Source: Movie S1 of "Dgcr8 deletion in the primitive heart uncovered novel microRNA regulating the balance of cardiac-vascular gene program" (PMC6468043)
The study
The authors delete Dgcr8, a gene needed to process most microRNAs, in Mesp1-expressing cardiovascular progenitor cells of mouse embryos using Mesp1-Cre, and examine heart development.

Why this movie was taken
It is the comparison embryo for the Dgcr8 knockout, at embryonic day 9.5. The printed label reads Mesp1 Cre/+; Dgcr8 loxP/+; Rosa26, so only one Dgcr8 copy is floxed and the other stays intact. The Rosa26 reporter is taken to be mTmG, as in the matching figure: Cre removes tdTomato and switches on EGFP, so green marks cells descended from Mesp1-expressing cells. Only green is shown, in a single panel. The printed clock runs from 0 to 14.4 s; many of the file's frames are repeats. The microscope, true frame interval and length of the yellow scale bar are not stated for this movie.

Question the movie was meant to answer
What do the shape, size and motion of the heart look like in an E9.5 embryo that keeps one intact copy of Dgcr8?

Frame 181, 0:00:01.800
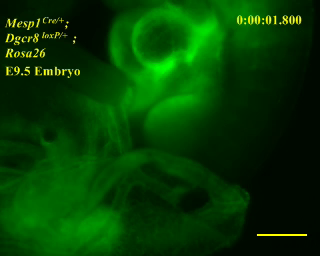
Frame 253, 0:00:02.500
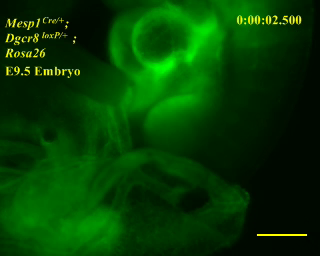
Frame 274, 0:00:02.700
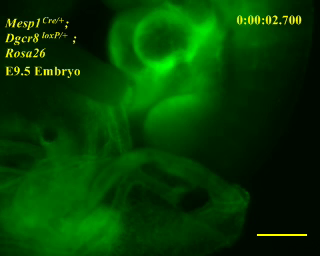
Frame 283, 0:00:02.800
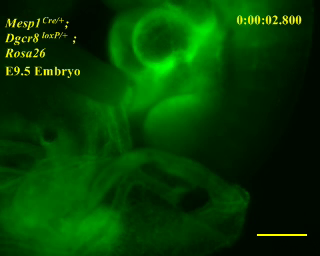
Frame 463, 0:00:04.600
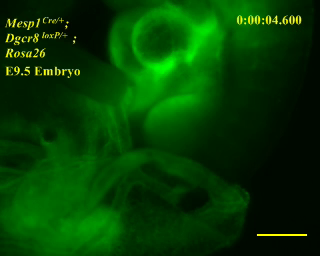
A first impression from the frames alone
The chamber's twitch is brief while its rest is very long, which simple cooling does not easily explain. In each of seven cycles the chamber narrows and mostly recovers within about 0.2 s, then rests for about 2 s, so contraction takes only about a tenth of the cycle. This ratio does not depend on whether the printed clock is real time, because a wrong clock would stretch both parts equally. Cooling normally slows cross-bridge cycling and calcium clearance as well as pacemaker firing, so a uniformly cooled heart should also twitch slowly. The selective lengthening of rest points (inference) to slow impulse generation or regular block upstream of fairly normal contractile muscle, for example in a poorly oxygenated or stressed embryo, or to a pacemaker more temperature-sensitive than the muscle. The notes favoured cooling and did not use this ratio as a test.

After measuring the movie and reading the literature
Brief beats, long rests: cooling could explain it
In one mouse embryo, all seven filmed heartbeats were a squeeze of about 0.2 s every 2.3 s; published adult mouse data show that cooling slows heart rate more than it slows each squeeze, so a long rest needs no conduction block, but the embryo's temperature was never reported.

What is missing comes first. Nobody warmed this embryo, and the paper gives no imaging temperature, so the cause is untested.

The observation holds in seven of seven beats of one E9.5 embryo with one intact Dgcr8 copy. The round green chamber beats every 2.26-2.29 s, 26 a minute. Images come only every 0.1 s, but the rhythm drifts against that sampling, so folding the beats gives a smooth twitch: area falls 31%, width 0.13 s at half depth and 0.215 s at 20% depth, about a tenth of the cycle. 'Rest' is too strong. Area stays at 97% for 0.9 s, then refills, and a crescent beside the chamber has its own slower event about 0.9 s after six of six scorable beats.

The interpretation is half right. Its premise, that cooling should stretch twitch and cycle alike, fails in adult mouse right atria: from 37 to 24 C the cycle lengthened 3.6-fold but the twitch only 1.66-fold (PMC12552296). That supports the last option in the finding, a pacemaker more temperature-sensitive than muscle. Embryos of this age beat at 109-127 a minute at 37 C (PMC3229565); the atrial coefficient turns that into 26 a minute at about 21-23 C (inference). I put cooling at about 65%.

Several results go against it. The only other embryo, the knockout, is as slow (1.93 s) but contracts for about a quarter of its cycle, so cold alone does not produce the short fraction. Sampling every 0.285 s in one embryo leaves that contrast suggestive. Cultured wild-type cells are also slow, with calcium events about 27% of the cycle wide. Zebrafish embryos slow rate and wall speed nearly equally when cooled (PMC2291041). The coefficient comes from adult transgenic atrium.

Block upstream has no positive support: the neighbouring event is one-to-one. A hidden regular block is not excluded, because the pacemaker is not identified in view. Moderate hypoxia is too weak, lowering rate 16% rather than 76%; deeper stress remains possible.

The late crescent event is the leftover. Atrium, outflow tract or passive filling all fit; slow conduction in such regions is known (PMC7403774), though the lags measured there were only 20-30 ms.

The authors neither report nor plot any of this. Nearest in print is the atrial temperature study; only one embryo's numbers are left as new. A warming series with fast imaging that includes the atrium would decide.

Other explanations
(1) Regular block upstream, about 8%. Seen against: intervals regular to 13 ms; the one neighbouring event is 1:1 in 6 of 6, no extra events. Needs a view of sinus venosus or atrium; the pacemaker region is not identified, so a hidden regular 2:1 block is not excluded. (2) Hypoxia, light damage or other stress slowing the pacemaker, about 15%, alone or with cooling. 2% O2 lowers E9.5 rate by only 16% (PMC3229565) versus 76% here; deep anoxia is untested. (3) Sampling or clock artefact, about 5%: the twitch is 1-2 images wide, but seven folded beats give one smooth curve; a wrong clock keeps the ratio; the exact 0.1 s clock step may be nominal. (4) Longer contraction outside this plane, about 4%; neighbouring tissue does move later and more slowly. (5) One lost Dgcr8 copy, about 3%: supplement lists this genotype as normal heart, live born, normal life span; no wild-type embryo movie exists for comparison.

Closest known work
NEAREST: PMC12552296 (opened): mouse atria at 24/37/42 C; same uneven slowing of rate and twitch; differs in being adult transgenic atrium and force. Left as new: only the twitch and cycle numbers for one E9.5 embryo at unknown temperature. PMC3229565 (opened): E9.5 rate at 37 C and in 2% O2; no twitch duration in the passages read. PMC7403774 (opened): E9.25 OCT at 37 C, 1.5-2 Hz; quotes slow conduction in outflow tract (0.2-1.0 mm/s versus 5.5-10 in ventricles) and slower atria and AV ring; its measured lag within the outflow tract is 20-30 ms, much shorter than 0.9 s. PMC2291041 (opened): zebrafish embryos 22/28 C; opposite pattern. PMC3936829 and PMC4701665: search listing only, not opened.

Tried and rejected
Whole-body motion as source of the late event: rejected, the difference maps localise it to the crescent. Naming the crescent from optical flow: failed, under 3 px and ambiguous. cKO versus control twitch fraction: suggestive only; control averaged to 0.3 s reads 0.30 s against cKO 0.48 s, and two of three averaged offsets lost beats (6 and 4 of 7). My first cKO widths were mispaired (negative) and replaced in a check. An earlier draft gave the crescent event as about three times the main twitch and called the interpretation not supported; both are corrected here. No paper testing embryonic mouse twitch duration against temperature was found.

